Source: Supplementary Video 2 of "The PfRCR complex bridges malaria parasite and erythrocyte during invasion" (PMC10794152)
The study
The authors study PfRCR (PfRH5, PfCyRPA and PfRIPR), which Plasmodium falciparum needs to invade human erythrocytes. Besides structural work, they compare parasites carrying wild-type PfRH5 with parasites whose PfRH5 is locked by two added disulfide bonds.

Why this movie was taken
It is the wild-type example in the live calcium assay. Human erythrocytes were preloaded with Fluo-4AM, a calcium dye (green, brighter when calcium rises), then mixed with purified schizonts, the stage that releases merozoites. The caption says only "wild-type"; this is probably the PfRH5 WT comparison line, and rapamycin treatment is not stated. Two panels show the same field: left, apparently transmitted light overlaid with green; right, green alone (panels are not labelled). 60x objective, 37 °C, one frame per second; printed clock in seconds, from 00. Red arrows added by the authors mark invasion events. Scale bar 5 µm.

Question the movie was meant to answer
When wild-type merozoites meet erythrocytes, does the erythrocyte calcium signal change, and if so in which cells, where and when?

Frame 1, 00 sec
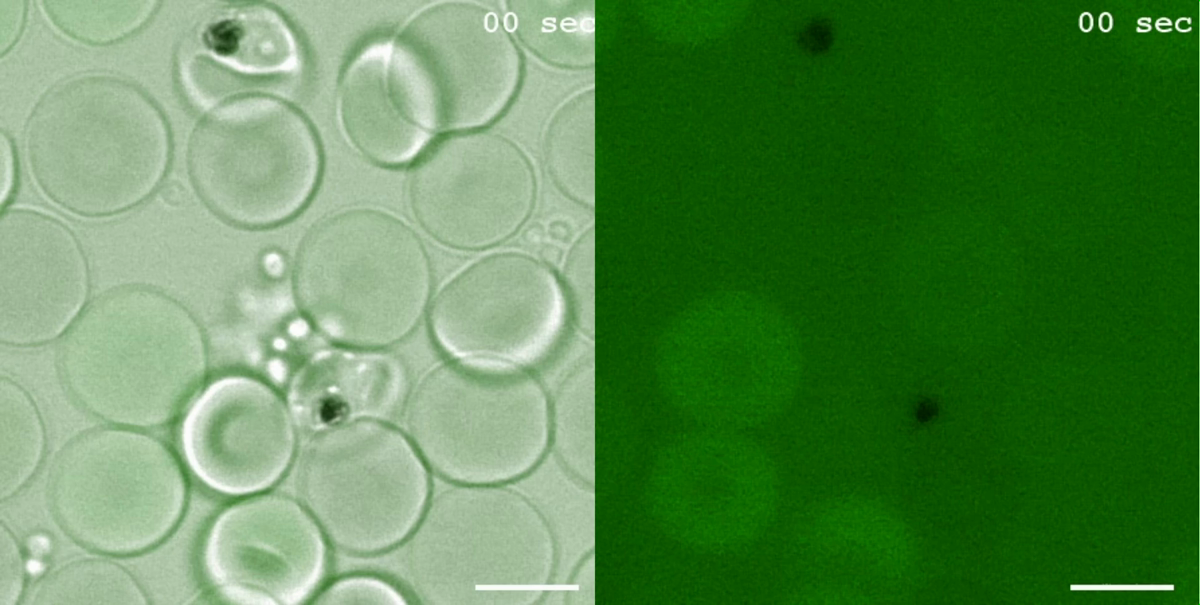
Human erythrocytes are waiting here beside mature *P. falciparum* schizonts. Each schizont packages daughter merozoites around a crystal of hemozoin, the waste of haemoglobin digestion. At egress the merozoites spill out and must invade a new erythrocyte within minutes. From other work, a merozoite attaches, deforms the host membrane and reorients its apex; PfRH5, carried with PfCyRPA and PfRIPR, then binds basigin on the erythrocyte, and the parasite enters through a tight junction. A calcium rise has been linked to the PfRH5-basigin step, but its source and role are debated. Resting erythrocytes pump calcium out to keep it far below plasma levels, so even a small leak should brighten Fluo-4. The test is whether a merozoite's contact produces such a rise, and in which cell.

At this moment the erythrocytes look at rest: most barely exceed background Fluo-4, and none shows a bright focus. A few are modestly brighter throughout, probably from uneven dye loading or resting calcium. Two parasitised cells still hold compact hemozoin, which blocks light and appears dark in the Fluo-4 panel. The roughly 1 µm refractile bodies beside the central one could be merozoites already released, or debris; one frame cannot settle that, and no invasion is marked yet.

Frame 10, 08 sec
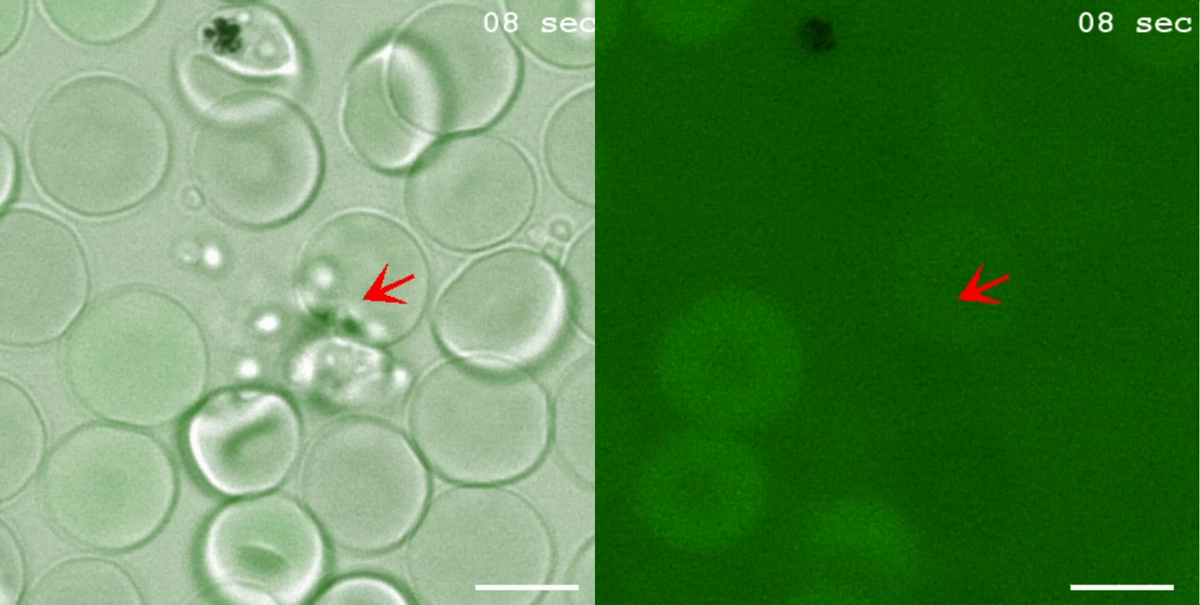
Merozoites have left the central schizont and are already attacking its neighbours, but no erythrocyte has raised its calcium. The refractile bodies left uncertain at the start now read as freshly released merozoites: about eight to ten fan out over the first three seconds, so egress was probably already under way at clock 00. What remains of their host crumples, and its hemozoin blurs and disappears from view, perhaps by leaving the focal plane.

At 3 s, merozoites lie on the near rim of the cup-shaped erythrocyte; by 5 s, when the first arrow appears, that rim is dented, and by 8 s the cell is folded. The larger erythrocyte above the remnant is marked next, with merozoites along its distorted lower margin. Such buckling fits the actomyosin-driven deformation known to precede entry. Neither marked cell shows a clear Fluo-4 rise, so early contact and deformation do not detectably raise calcium here; probably the PfRH5-basigin step is still to come. The brighter bystanders remain steady, supporting dye loading or resting calcium.

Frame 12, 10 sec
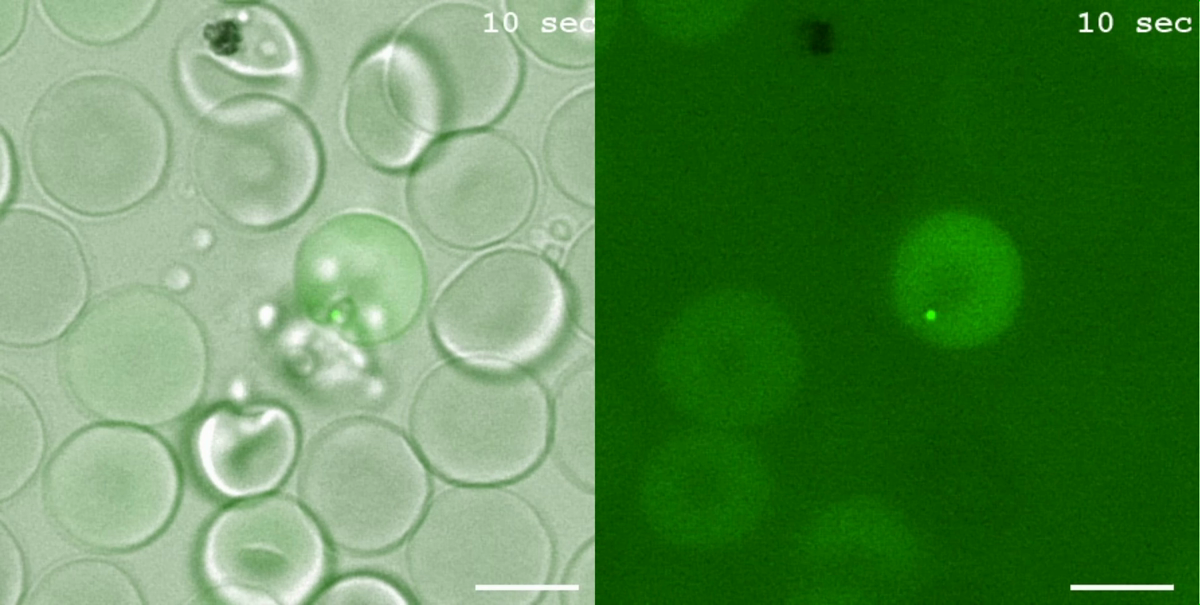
The marked erythrocyte above the schizont remnant has now raised its calcium, about five seconds or less after its neighbours came under attack. Its Fluo-4 signal is barely above background at 9 s, but by 10 s it outshines the resting bystanders across the whole cell. The dimmer centre probably reflects the thin middle of the biconcave disc. A sharp focus has also appeared at its lower margin, among the attached merozoites.

The weak cell-wide rise is visible before the focus, but one frame per second and a single focal plane cannot establish which came first. The focus probably marks a merozoite-erythrocyte contact, where calcium enters or Fluo-4 reaches a calcium-rich parasite compartment, as through an apical opening proposed in other work. The timing fits the PfRH5-basigin step, but this movie does not show PfRH5.

The response is cell-specific: the smaller cup-shaped erythrocyte is deeply notched beneath a merozoite yet stays dim, so deformation alone does not suffice. The responding cell's lower margin now looks less distorted, but entry is not yet visible.

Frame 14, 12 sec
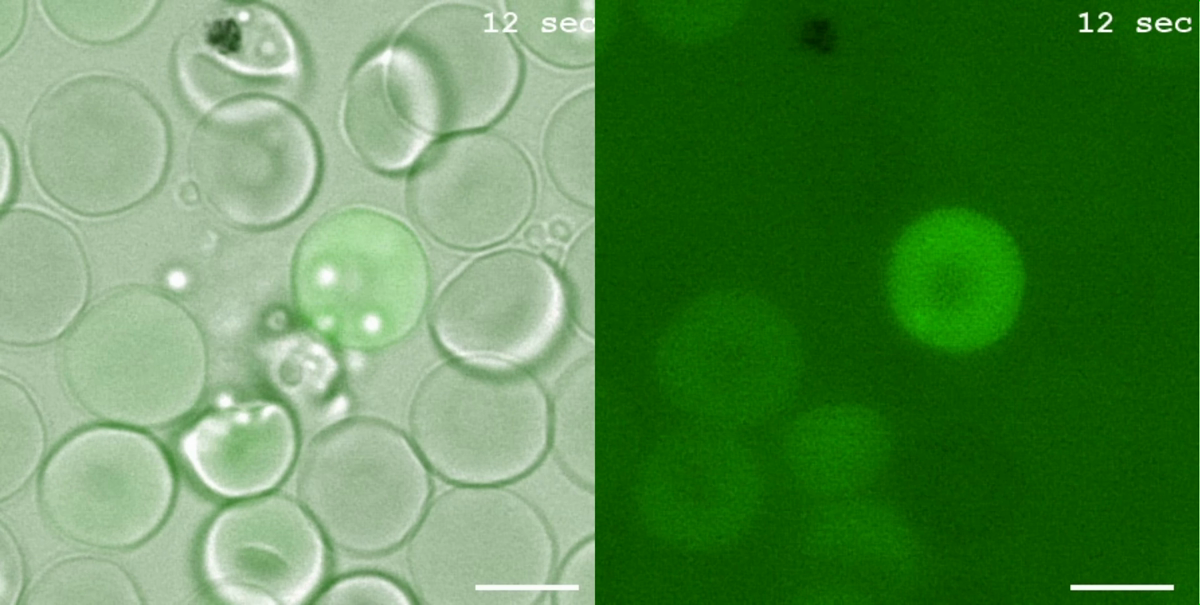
The second attacked erythrocyte, the cup-shaped one, now raises its own calcium, so its dim state at 10 s was a delay, not a failure to respond. It emerges from background at 11 s and brightens by 12 s, at least six seconds after it was first dented. Its notch opens as calcium rises, with merozoites still along that rim. As in the first cell, deformation comes before calcium, which fits a later step such as PfRH5-basigin engagement. No bright focus is seen here, though a brief or out-of-plane one could be missed.

In the first cell the focus fades by 11 s and is gone by 12 s, while the cell-wide Fluo-4 signal keeps climbing. Calcium probably still enters faster than the pump removes it, and diffusion evens it out within about a second. That cell's outline is now smooth and round, but whether the merozoites over it are inside cannot be told. Bystanders without visible merozoites stay steady, so the response remains confined to attacked cells.

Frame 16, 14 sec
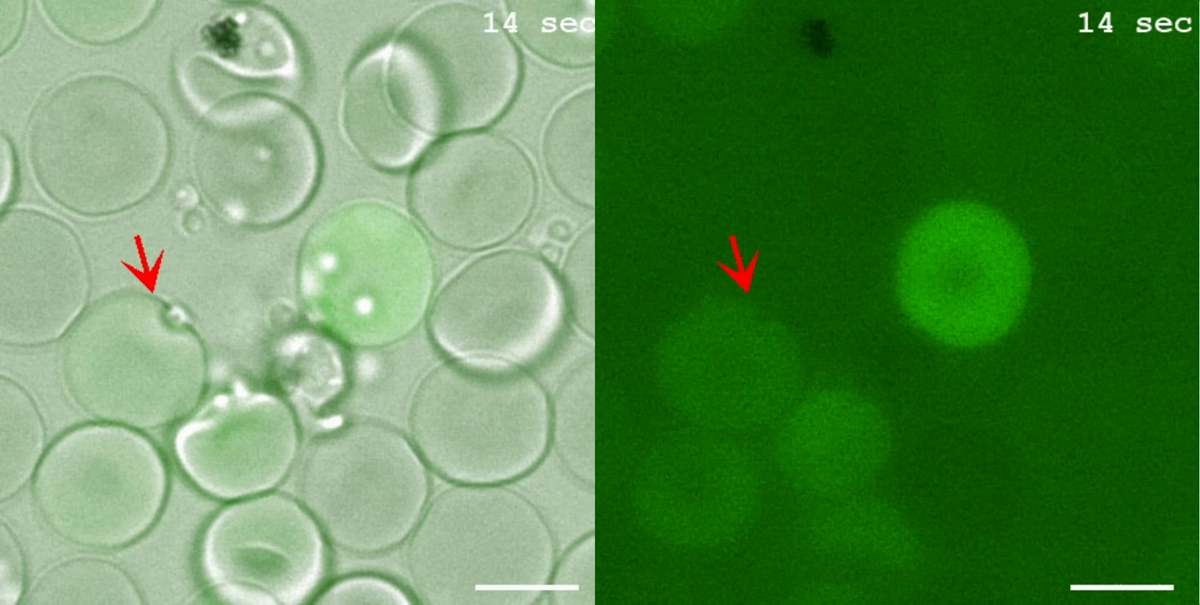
A third erythrocyte now comes under attack, and it is one of the brighter bystanders that had no visible merozoite. A free merozoite just outside it at 12 s reaches its rim by 13 s, and by 14 s sits in a small pit there, where the new arrow points. Contact to indentation thus takes about a second, consistent with the merozoite's actomyosin motor pulling the membrane around itself. The pit is much more local than the earlier buckling, perhaps because only one parasite is engaged. Fluo-4 in this cell does not rise, so its modest brightness predates contact and is not a response; again, deformation comes first.

The cup-shaped erythrocyte brightens a little more and keeps rounding out, though merozoites still ruffle its rim. The first responder stays bright but no longer clearly climbs, suggesting that calcium entry and pumping are nearing balance, or that the dye is approaching saturation. Merozoites still overlie it, but entry remains unproven.

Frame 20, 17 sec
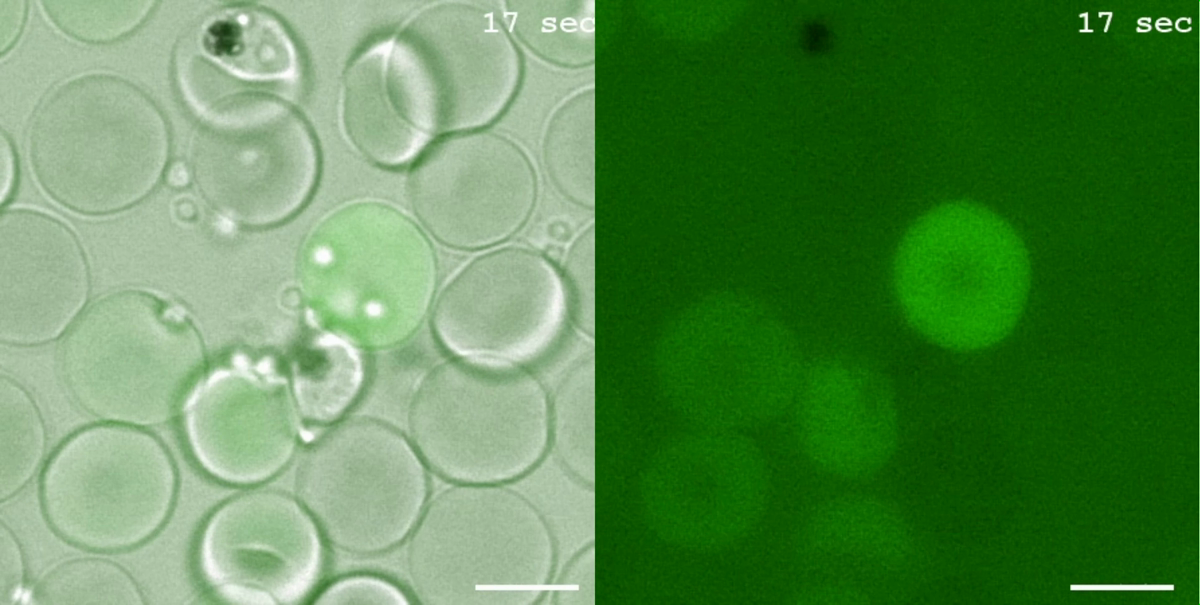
The three attacked erythrocytes now sit at different stages. The first responder has reached a plateau, staying round and evenly bright in Fluo-4 for three seconds, so its raised calcium is sustained rather than a brief spike, though dye saturation could hide any further rise. The refractile merozoites over it shift only slightly, and entry still cannot be confirmed.

The cup-shaped erythrocyte loses most of its remaining notch and rounds up, pressing against the schizont remnant with merozoites still clustered on its rim. Its Fluo-4 signal stays raised but much weaker than the first cell's, perhaps from lower dye loading or a smaller calcium influx. Its signal looks patchier by 17 s, possibly from overlying parasites or tilting.

The third erythrocyte keeps its merozoite in the pit without a clear calcium rise. Only about four seconds have passed since contact, still within the delay of the other two.

Dark material, probably hemozoin, reappears in the remnant from 15 s, supporting a focus change earlier.

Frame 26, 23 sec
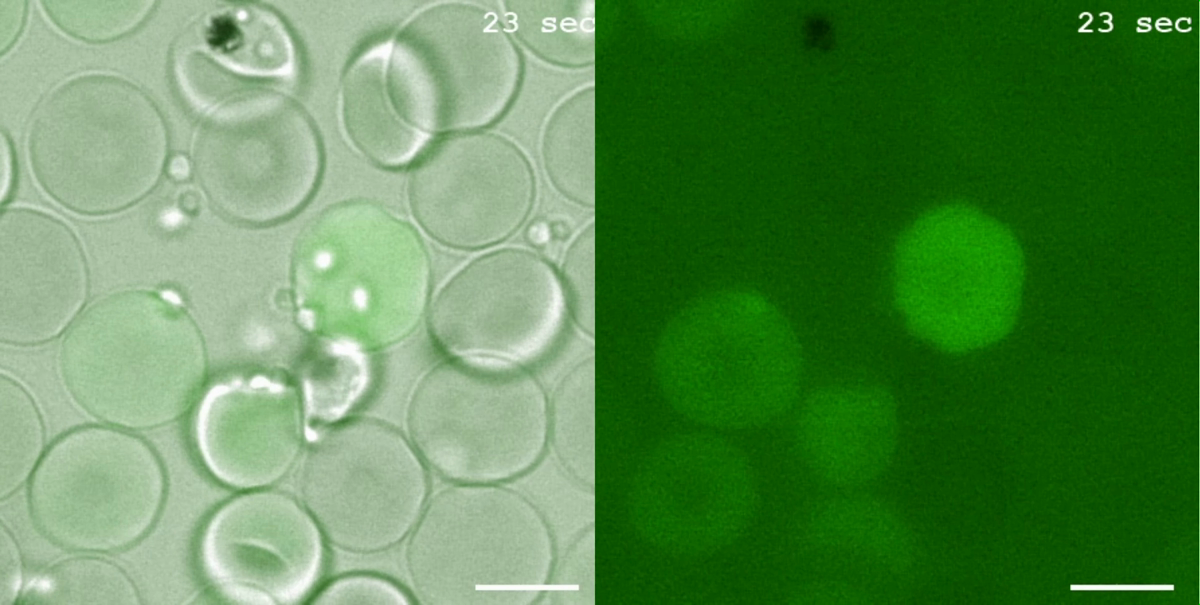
The third erythrocyte now answers its attacker with calcium, about seven seconds after contact. Its merozoite wrenches the membrane into a deeper pit at 18-20 s. Between 19 and 20 s Fluo-4 jumps by about a third across the whole cell, with a faint focus at the pit in the same frame; it then creeps up to about 40% above its earlier level by 23 s. The pit recoils by 22 s, leaving the merozoite at the rim, its entry unproven. In other work the calcium flux likewise coincides with a last pull and recoil of the membrane, just before entry (PMC8206130). A focus and a cell-wide rise arriving together strengthen the case for a calcium source at the contact, although their order is not resolved.

The cup-shaped erythrocyte buckles again at 18 s, and a sharp focus flashes among its merozoites at 19 s, then vanishes as the cell rounds up. This is probably another merozoite engaging. No clear further cell-wide rise follows, so the extra calcium may be small.

The first responder stays bright, but its dimmer centre fills in and its outline turns slightly angular. This may be early echinocytosis, the spiky shrinkage known from other work to follow invasion.

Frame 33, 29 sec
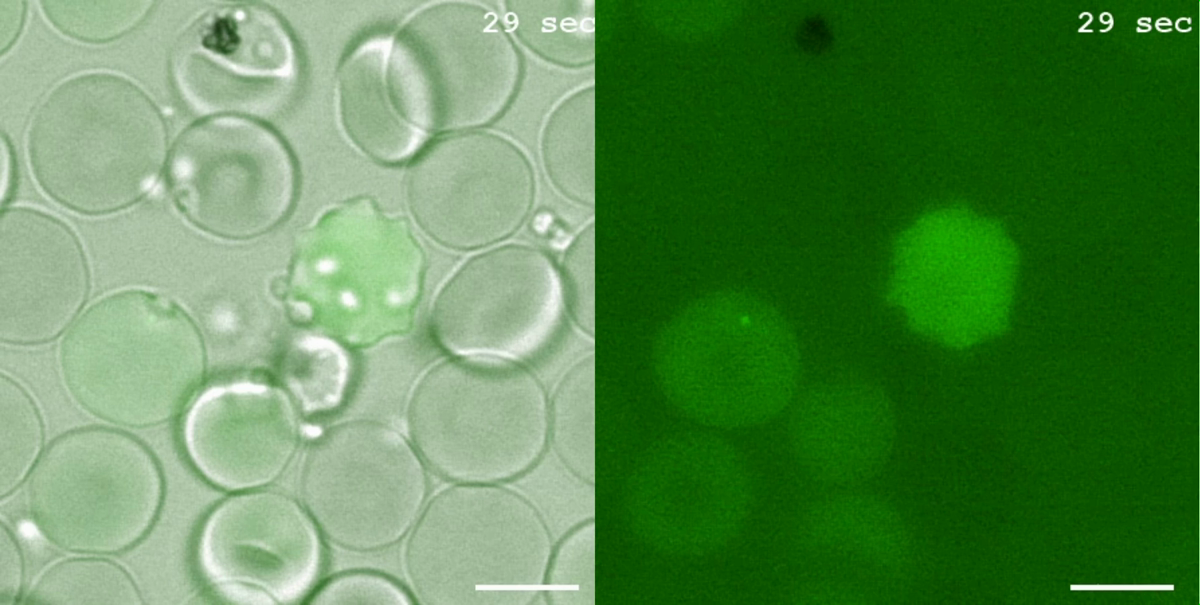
The first responder now becomes an echinocyte, its first scallops showing about 14 s after its calcium rose, confirming what its angular outline hinted. Scallops deepen into spicules around the margin while Fluo-4 stays high. Sustained calcium can open Gardos channels, so potassium and water leave, but in other work blocking these channels did not stop invasion-linked echinocytosis, and membrane remodelling is proposed instead; parasites that triggered the calcium flux but failed to enter also caused it (PMC8206130). Spicules therefore do not prove entry here. A new refractile spot forms as spikes grow, so not every bright spot need be a merozoite.

The third erythrocyte's merozoite changes from a bright bump on the rim to a dimmer body just inside the outline, probably during entry. A Fluo-4 focus, faint at 26 s and sharp by 28-29 s, lies slightly deeper than it, perhaps at the apex or in a calcium-rich parasite compartment. The cell stays smooth.

The cup-shaped erythrocyte starts to dim at about 24 s and loses roughly a third of its rise by 29 s, probably through calcium pumping. Above the first responder, small bodies, probably merozoites, meet a resting erythrocyte at 27-28 s; it shifts toward them by 29 s without a Fluo-4 rise.

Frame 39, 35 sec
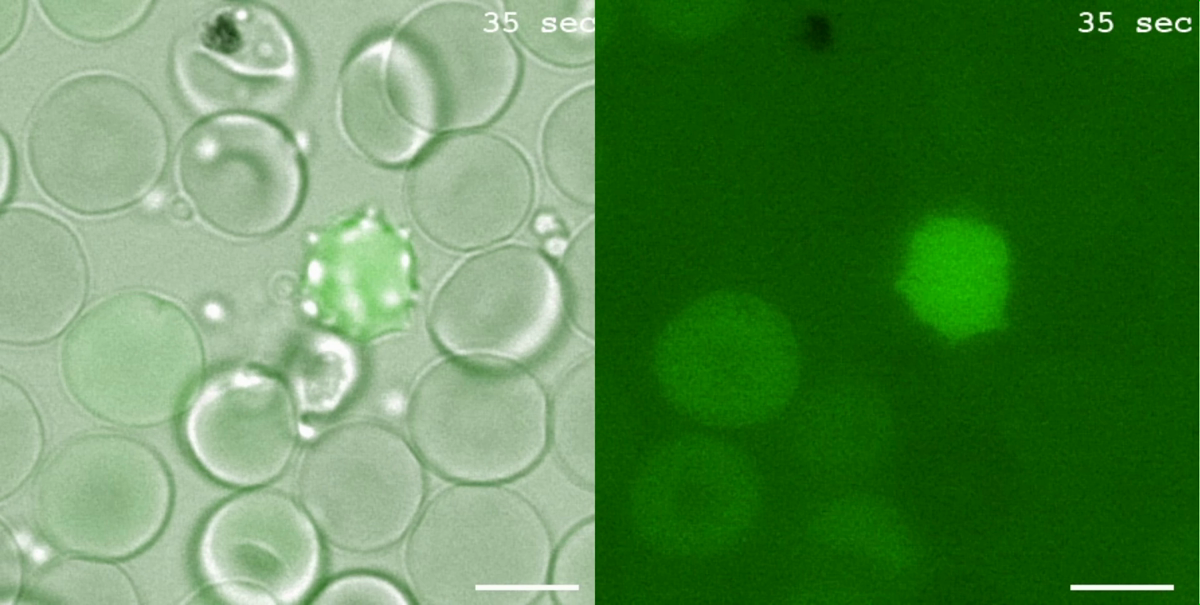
The first responder's echinocytosis deepens into shrinkage: its Fluo-4 outline loses about a fifth of its area, from an equivalent diameter of 6.6 to 5.9 µm, while blunt scallops sharpen into knobbed spicules. Its mean Fluo-4 climbs about 15% as it narrows, but total Fluo-4 does not rise. The same dye is therefore probably being packed into a smaller, thicker profile, with no need for further calcium entry, and the membrane has not grossly leaked. Water loss could contribute, but membrane drawn into spicules and rounding toward a sphere would also narrow the outline. Many refractile spots are now probably spicules seen end-on, so the earlier reading of all of them as merozoites is less secure. A small clear body already at its side is left outside as the margin retracts, perhaps a merozoite that did not enter or a vesicle.

In the third erythrocyte, the Fluo-4 focus fades from 33 s and is gone by 35 s as the merozoite blurs from view. This fits completed entry, though the parasite may only have left focus. The cell stays bright and smooth.

The cup-shaped erythrocyte has now lost about two-thirds of its rise while an unattacked bystander holds steady, making calcium pumping more likely than bleaching. The erythrocyte above, still touched by small bodies, shows no calcium rise.

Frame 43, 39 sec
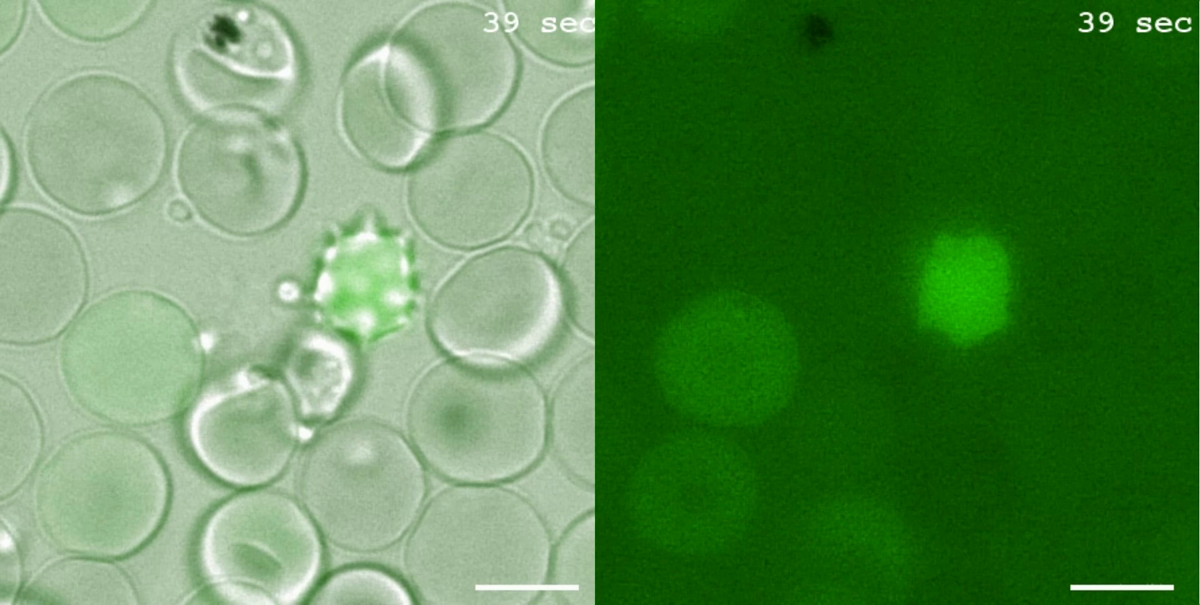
A fourth erythrocyte now comes under attack without a calcium response. A small body, very probably a merozoite, reaches the rim of the erythrocyte above at about 36 s, on the side away from the earlier bodies, and by 37-38 s that rim is notched beneath it. Fluo-4 stays at background, as expected so soon if calcium again follows deformation, though this cell is so dim that it may hold little dye.

The two stronger calcium responses have opposite outcomes. The cup-shaped erythrocyte has lost about nine-tenths of its rise by 39 s, beside a fairly steady unattacked cell, which fits pumping overtaking a brief influx. The first responder stays bright and keeps shrinking; there the leak probably persists or exceeds the pump's capacity. Its spicules lengthen and its Fluo-4 outline narrows again, to about 5.3 µm across, though the abrupt step at 39 s comes as the cell shifts away from the remnant, so tilt or focus may contribute. The clear body left outside appears refractile and displaced at 39 s, or a neighbouring bump has detached; a merozoite or a vesicle remains possible.

A free body, probably another merozoite, reaches the third erythrocyte at 37 s and stays at its rim. No clear dent or further cell-wide calcium rise follows within two seconds.

